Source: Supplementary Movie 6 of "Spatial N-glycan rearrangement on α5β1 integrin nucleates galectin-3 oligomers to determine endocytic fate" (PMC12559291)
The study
The authors ask how the inactive (bent-closed) and active (extended, ligand-bound) forms of the adhesion receptor α5β1 integrin enter cells, following each form with a conformation-specific antibody.

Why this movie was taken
It follows the antibody 9EG7, which labels the active form, in living human RPE-1 cells genome-edited to carry GFP-tagged AP2, an adaptor of the clathrin pathway. Cells were dipped for 2 min in Cy3-labelled 9EG7, washed, and imaged at 27 °C by lattice light sheet microscopy, starting within 2–4 min. Red is presumably 9EG7-Cy3 and green AP2-GFP; the colours are not spelled out. The movie is a 2D side view of one cell slice. Two small boxes are enlarged in the insets (upper and lower), around events chosen by the authors; a circle appears in the insets at times. Volumes of 60 planes were taken every 1.56 s; the clock, apparently min:s, runs 00:00–02:01. Scale bar 10 µm. Text covers the opening frame.

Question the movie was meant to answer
Do the 9EG7 spots coincide with AP2 during uptake or not, and where and when?

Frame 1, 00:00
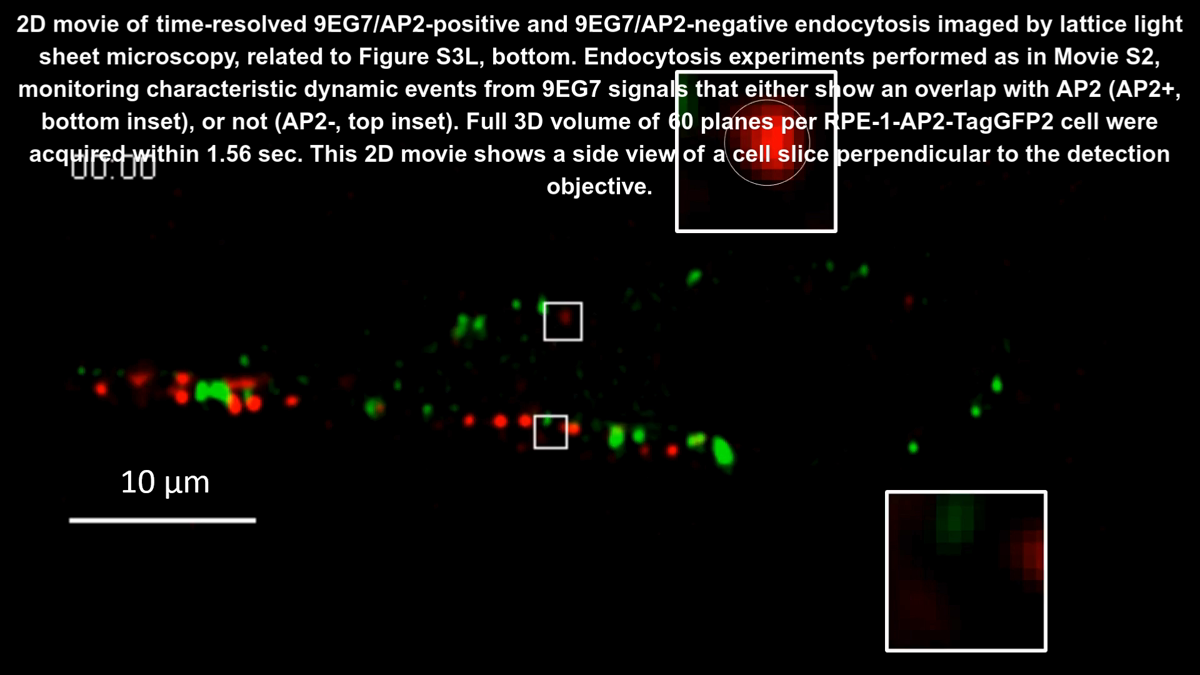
Α5β1 integrin is the RPE-1 cell's main fibronectin receptor. In its extended, ligand-bound form it links matrix to the actin cytoskeleton, and the cell keeps recycling it by endocytosis. In the classical route, AP2 binds PIP2 and cargo at the plasma membrane and recruits clathrin. The coated pit then typically matures over about a minute, pinches off and sheds AP2. An AP2 spot therefore reports a coated pit or plaque, while uptake that never gathers AP2 points to a clathrin-independent carrier. The movie asks which applies to active β1, tagged by 9EG7.

At the start, most active integrin lies along the lower, presumably substrate-facing surface, where 9EG7 forms a row of bright puncta. That fits a receptor held by matrix, although antibody access could also shape the pattern. AP2 structures mark both the lower and upper surfaces, and the larger lower ones may be plaques or clustered pits. The two labels mostly sit side by side, with overlap at only a few spots. Near the upper surface, the circled 9EG7 punctum has no AP2 on it, only beside it. In the lower box, a weak AP2 spot and 9EG7 are still separate. One frame cannot tell whether any punctum has already been internalised.

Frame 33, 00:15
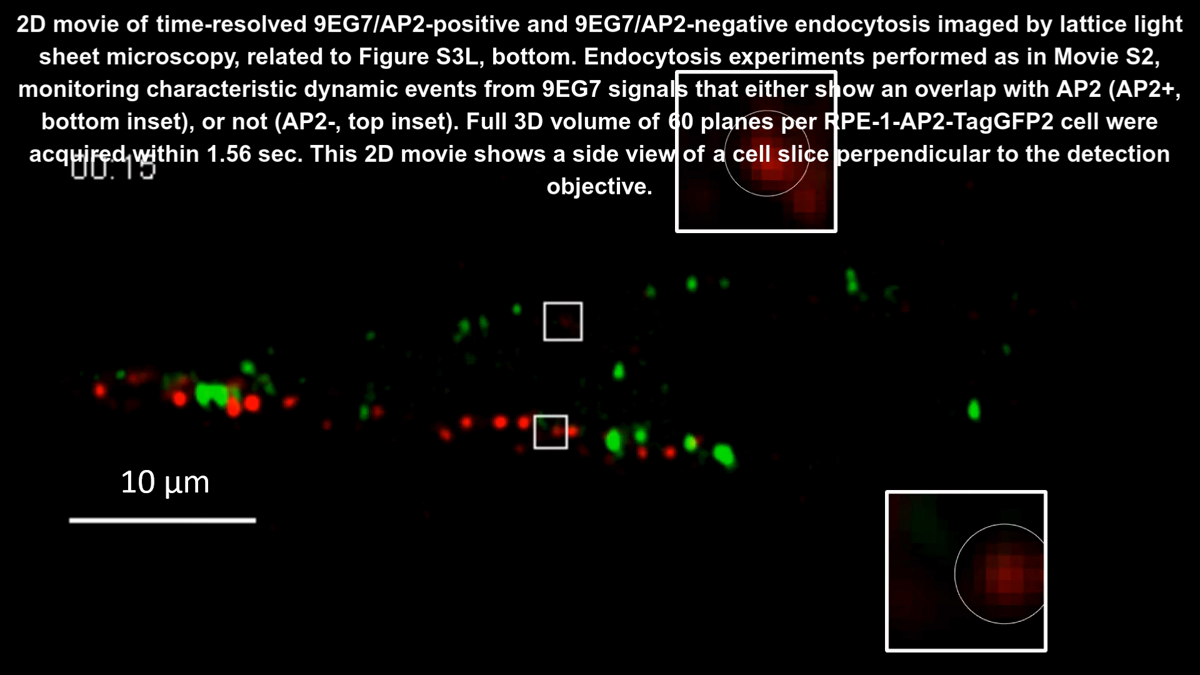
Active β1 stays largely separate from AP2 over these 15 s, but in the lower box one pool moves. The circled 9EG7 punctum starts almost touching a brighter neighbour at the box's edge, with centres about 0.45 µm apart, and by 00:15 the gap is about 0.75 µm. The rest of the row hardly shifts sideways, so two integrin clusters are really parting and sample drift does not explain it. They could be pieces of one cluster separating, or one could be sliding along the membrane. The circled punctum carries no visible AP2, and the weak AP2 spot nearby stays faint and apart from it, so no coated pit is evident there yet. The brighter neighbour does carry a weak, flickering AP2 signal.

Near the upper surface, the circled 9EG7 punctum holds its place without gathering AP2, and the adjacent AP2 spot has gone. Its brightness fluctuates too much for a loss of cargo to be read from it. The large lower AP2 structures persist, as plaques or long-lived clusters would, whereas several smaller AP2 spots appear or fade, through pit turnover or movement across the slice.

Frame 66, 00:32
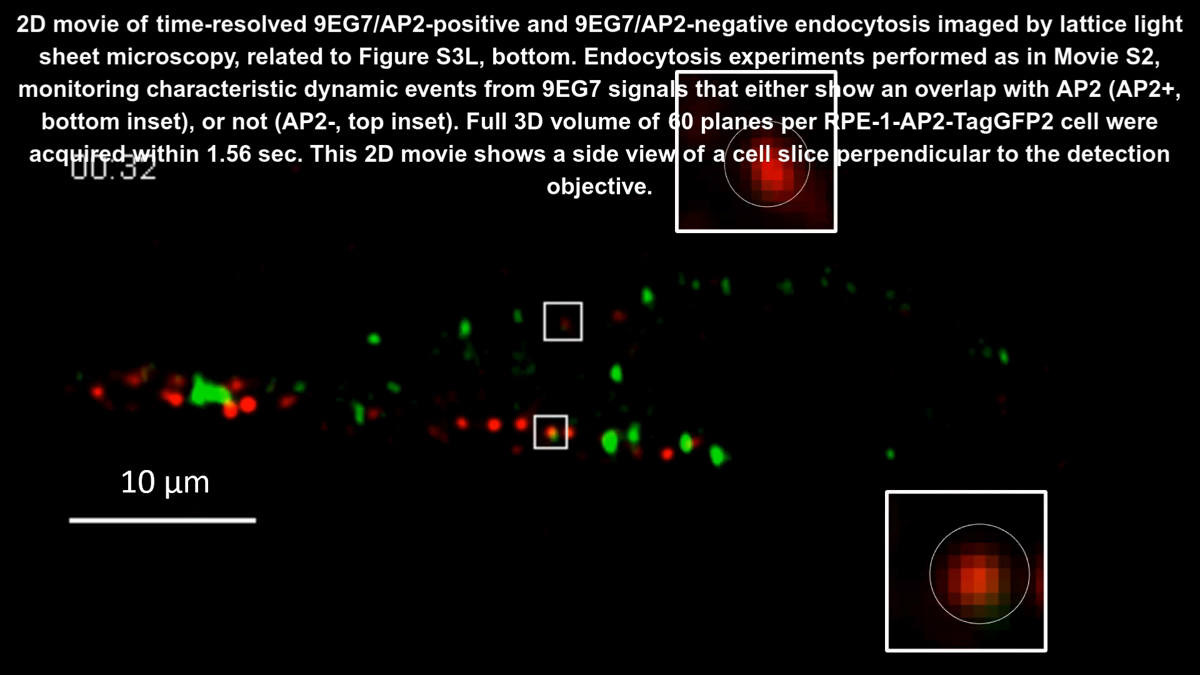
Active β1 now appears to gather AP2 at the lower surface. The circled 9EG7 punctum in the lower box carries no AP2 signal until about 00:26, shows a faint trace around 00:29 and clearly overlaps AP2 by 00:32, slightly more on one side. AP2 emerges on the spot rather than arriving from the faded neighbour, so a coated pit is probably assembling on integrin that was already clustered. A pit entering the slice, or lying unresolved beside the cargo, could look similar. The 9EG7 signal persists, so nothing here shows that it has been internalised.

The punctum goes on parting from its bright 9EG7 neighbour until about 00:23, when they are roughly 0.95 µm apart, and the gap then changes little. AP2 therefore gathers only after the cluster has separated. Most of the remaining shift is shared by other 9EG7 puncta in the row, so that part is drift of the cell or sample.

Near the upper surface, the circled 9EG7 punctum still recruits no visible AP2. Elsewhere, an isolated bright AP2 spot disappears between 00:23 and 00:26, by uncoating or by leaving the slice.

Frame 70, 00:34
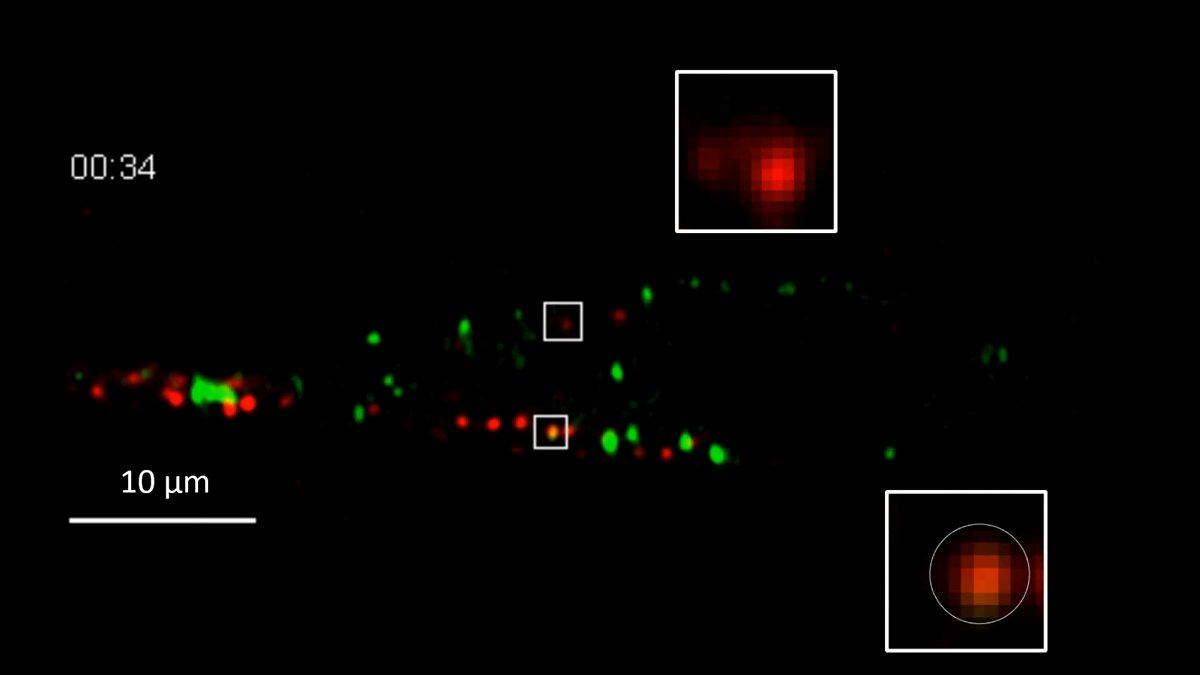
The AP2 signal on the active-β1 cluster at the lower surface strengthens and now sits over the centre of the 9EG7 punctum, where at 00:32 it was weaker and lay more to one side. Continued AP2 recruitment around clustered integrin, as in a growing clathrin-coated pit, would look like this. One volume takes about 1.6 s, however, so this is a single step that needs to persist. A small shift between the two labels could also improve the overlap. 9EG7 stays bright, so the cargo has not visibly left.

Near the upper surface, the 9EG7 punctum still has no AP2, and a fainter 9EG7 signal now shows beside it. That could be a neighbouring cluster or a piece separating, but one frame cannot tell. The authors' circle has gone from this inset, yet the punctum remains, so its removal is not evidence of uptake. The large lower AP2 structures are unchanged, as expected for long-lived plaques or clusters.

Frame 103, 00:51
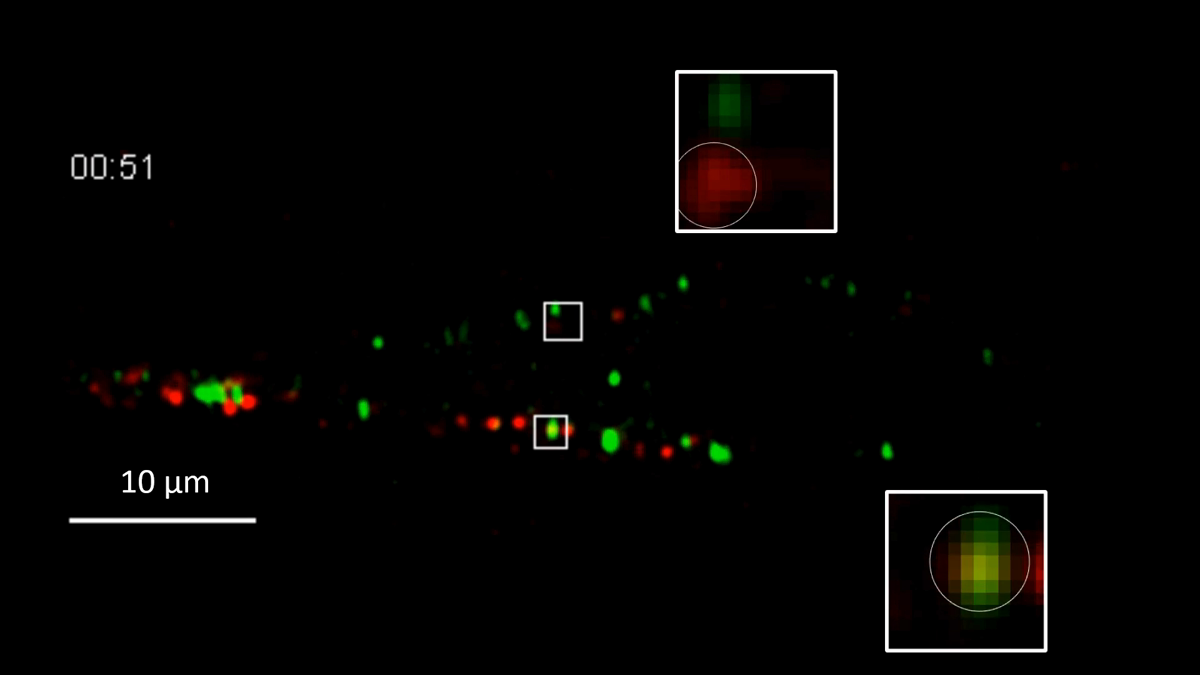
The AP2 coat on the active-β1 cluster at the lower surface persists and then grows, which strengthens the case for a coated pit assembling on clustered integrin. AP2 stays at modest strength until about 00:42, then roughly triples by 00:48 and remains high. From 00:48 its centre sits about 0.15 µm to one side of the 9EG7, so the coat may cover only part of the cluster; an offset this small could partly be imperfect alignment of the two channels. 9EG7 now looks weaker there, but bleaching or a shift in focus could explain that, and because AP2 has not been shed, scission is not shown. A second punctum in the same row also gains weak AP2 from about 00:45. Nearby, the smaller of two large AP2 structures weakens from about 00:39 and is gone by 00:44, while the larger one stays.

Near the upper surface, active β1 behaves differently. Its punctum travels roughly 0.7 µm along the cell while the lower punctum and a neighbouring 9EG7 spot hardly move, so drift does not explain it. An AP2 spot appears from about 00:37 but stays 0.9-1 µm away, on the outer side. If that spot marks the membrane, the punctum may already be an AP2-free carrier inside the cell, though lateral movement on sloping membrane remains possible. Its dimming at 00:51 is too recent to interpret.

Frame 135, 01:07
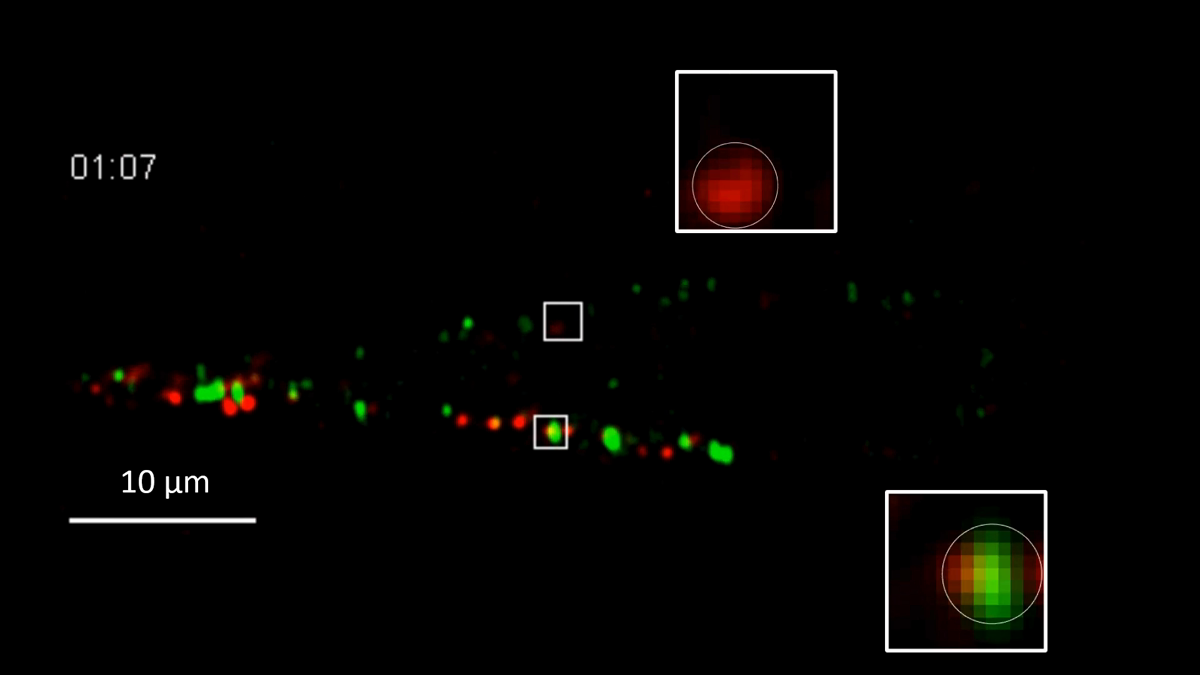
Active β1 and its AP2 coat stay together at the lower surface, but their overlap becomes more uneven. AP2 has now persisted on this punctum for roughly 35–40 s without being shed, within the usual lifetime of a maturing pit, so scission is still not shown. The sideways offset between AP2 and 9EG7, about 0.15 µm at first, widens to about 0.25 µm from 01:00 as AP2 reaches its strongest. A second coated punctum shows only about 0.1 µm, so channel misalignment probably explains just part of it. The integrin may sit at the coat's edge, perhaps still held by matrix, or a neighbouring pit may be unresolved. 9EG7 is about a quarter weaker than before the coat grew, while other 9EG7 puncta in the row stay bright, so general bleaching does not explain it. The second punctum in the row keeps its weak AP2, which is slowly strengthening. Just beyond the end of the row, a new AP2 structure emerges from about 00:55 and is strong by 01:05, beside 9EG7 and not on it.

Near the upper surface, active β1 stays without a lasting AP2 signal. The 9EG7 dimming at 00:51 was transient, and the punctum now moves little. The outer AP2 spot fades between about 00:57 and 01:03 without overlapping it, through disassembly, uncoating or leaving the slice. 9EG7 is unchanged by that loss, so this AP2 structure shows no sign of having taken up the integrin. The upper-surface AP2 spots farther out on either side still mark the membrane line, and the punctum lies about 0.8 µm inside it. That suggests an internal position, though a fold or a poorly sampled stretch of membrane cannot be excluded.

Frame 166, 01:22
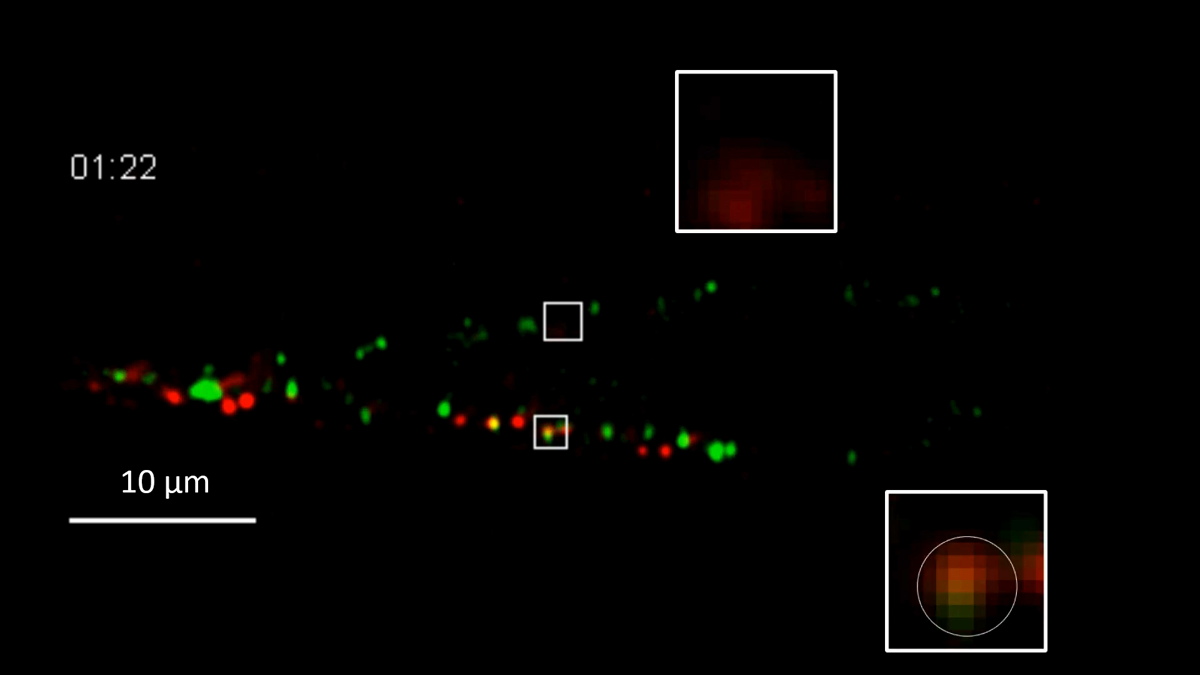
The coat on the lower active-β1 cluster largely comes apart while the integrin stays. AP2 remains strong until 01:14, then drops sharply by 01:18, after about 45-50 s on this punctum. 9EG7, which had dimmed under the full coat, returns close to its earlier brightness in nearly the same place, so the cluster has not simply left the slice and shows no lasting loss of cargo. A maturing pit that pinches off with a small share of cargo and sheds AP2 would look like this. An aborted pit, or an unresolved neighbouring pit turning over beside matrix-held integrin, would too, and the sideways offset keeps that last possibility open. The cargo shows no clear inward movement, and a weak AP2 signal is visible on it at 01:22, so uptake remains unproven. Over the same seconds a large AP2 structure about 3 µm along the lower surface, until now the size of a plaque, shrinks strongly. The second punctum in the row meanwhile overlaps AP2 more strongly by 01:21, so AP2 is not simply dimming everywhere.

Near the upper surface, active β1 still gathers no lasting AP2. Its punctum moves about 0.2 µm farther inward, which the lower row does not share. The upper AP2 line has itself sunk several tenths of a micrometre since the start, however, so the punctum may be settling with the cell's upper side; this small step is not evidence of transport. Its dimming at 01:22 resembles earlier fluctuations.

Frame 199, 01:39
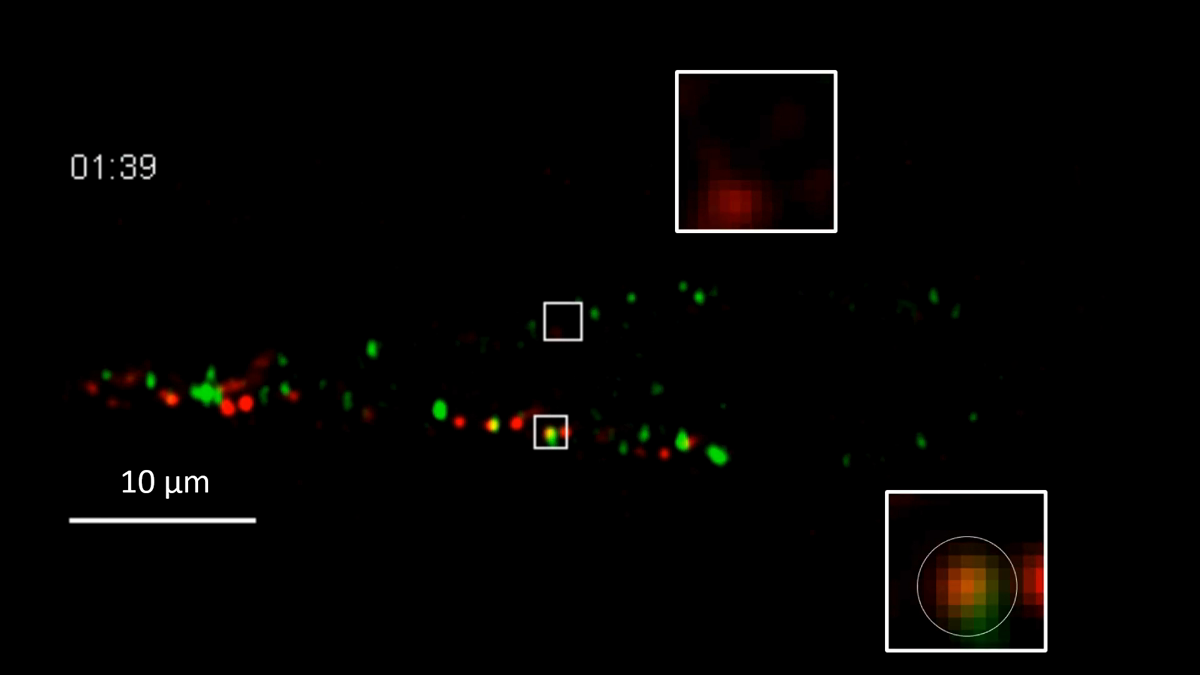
Active β1 at the lower surface appears to gather AP2 again after losing most of its first coat. AP2 on the circled 9EG7 punctum stays low and fluctuating from about 01:24 to 01:33 without clearing fully, then rises at 01:36 and 01:39 to a little under half of the first coat's peak, extending off one side. The integrin stays bright and in place throughout. AP2 coats form at the plasma membrane, so at least some of this cluster is probably still at the surface, which argues that the first coat did not carry all of it inside. A small share could have left, the first pit could have aborted, or neighbouring pits could be turning over beside matrix-held integrin; the renewed offset keeps that last option open. Pits forming one after another at a single hot spot are known from other cells (PMC2731173). The second punctum in the row keeps its AP2.

The large AP2 structure that was shrinking beside the lower box is almost gone by about 01:26, with only faint patches left where it stood. If it was a plaque, it has been dismantled; coat turnover along this surface is therefore not confined to small spots.

Near the upper surface, the 9EG7 punctum still gathers no lasting AP2. Its signal recovers by 01:24 and then fluctuates, so the 01:22 dimming was not cargo loss. The authors stop circling it after 01:28, yet it is still there.

Farther along the lower surface, a paired AP2 structure becomes a single one by 01:27, by loss or merging of the smaller part.

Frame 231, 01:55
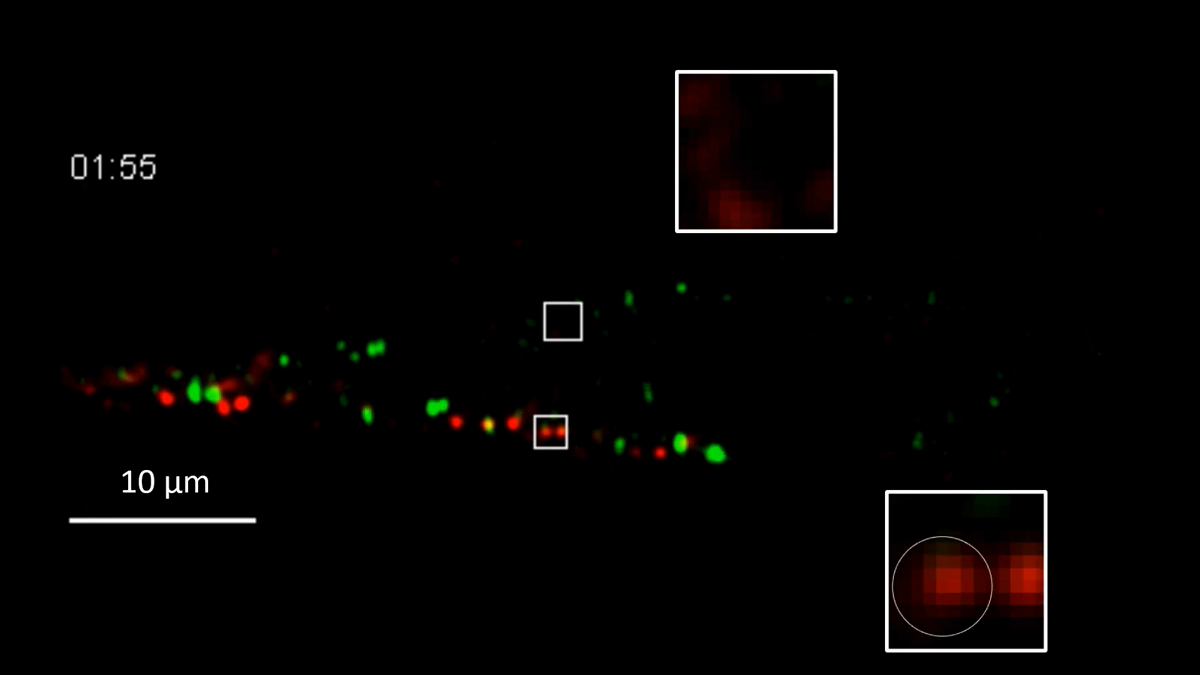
Active β1 at the lower surface loses its AP2 coat a second time and again stays behind. AP2 on the circled 9EG7 punctum dips around 01:46, jumps to its second-coat maximum at 01:47, stays raised to 01:52, then falls by 01:53 and is nearly absent by 01:55. So abrupt a loss fits uncoating after scission, but a pit leaving the slice would also give it. The 9EG7 punctum remains distinct and near its neighbour, so most of the cluster was not visibly carried inward. With the main AP2 rise lasting only about 15–20 s, dipping midway and staying below the first coat, I favour short-lived or aborted pits turning over at matrix-held integrin. A coat taking a small share of cargo remains possible. The second punctum in the row keeps its AP2, so the loss is local.

Near the upper surface, the 9EG7 punctum is last distinct around 01:43 and then leaves only faint, fluctuating patches, still without lasting AP2. The lower puncta stay bright, but this dim signal cannot distinguish transport from bleaching or departure from the slice. Nearby, one of two paired AP2 spots fades by 01:55, a separate turnover or focus change.

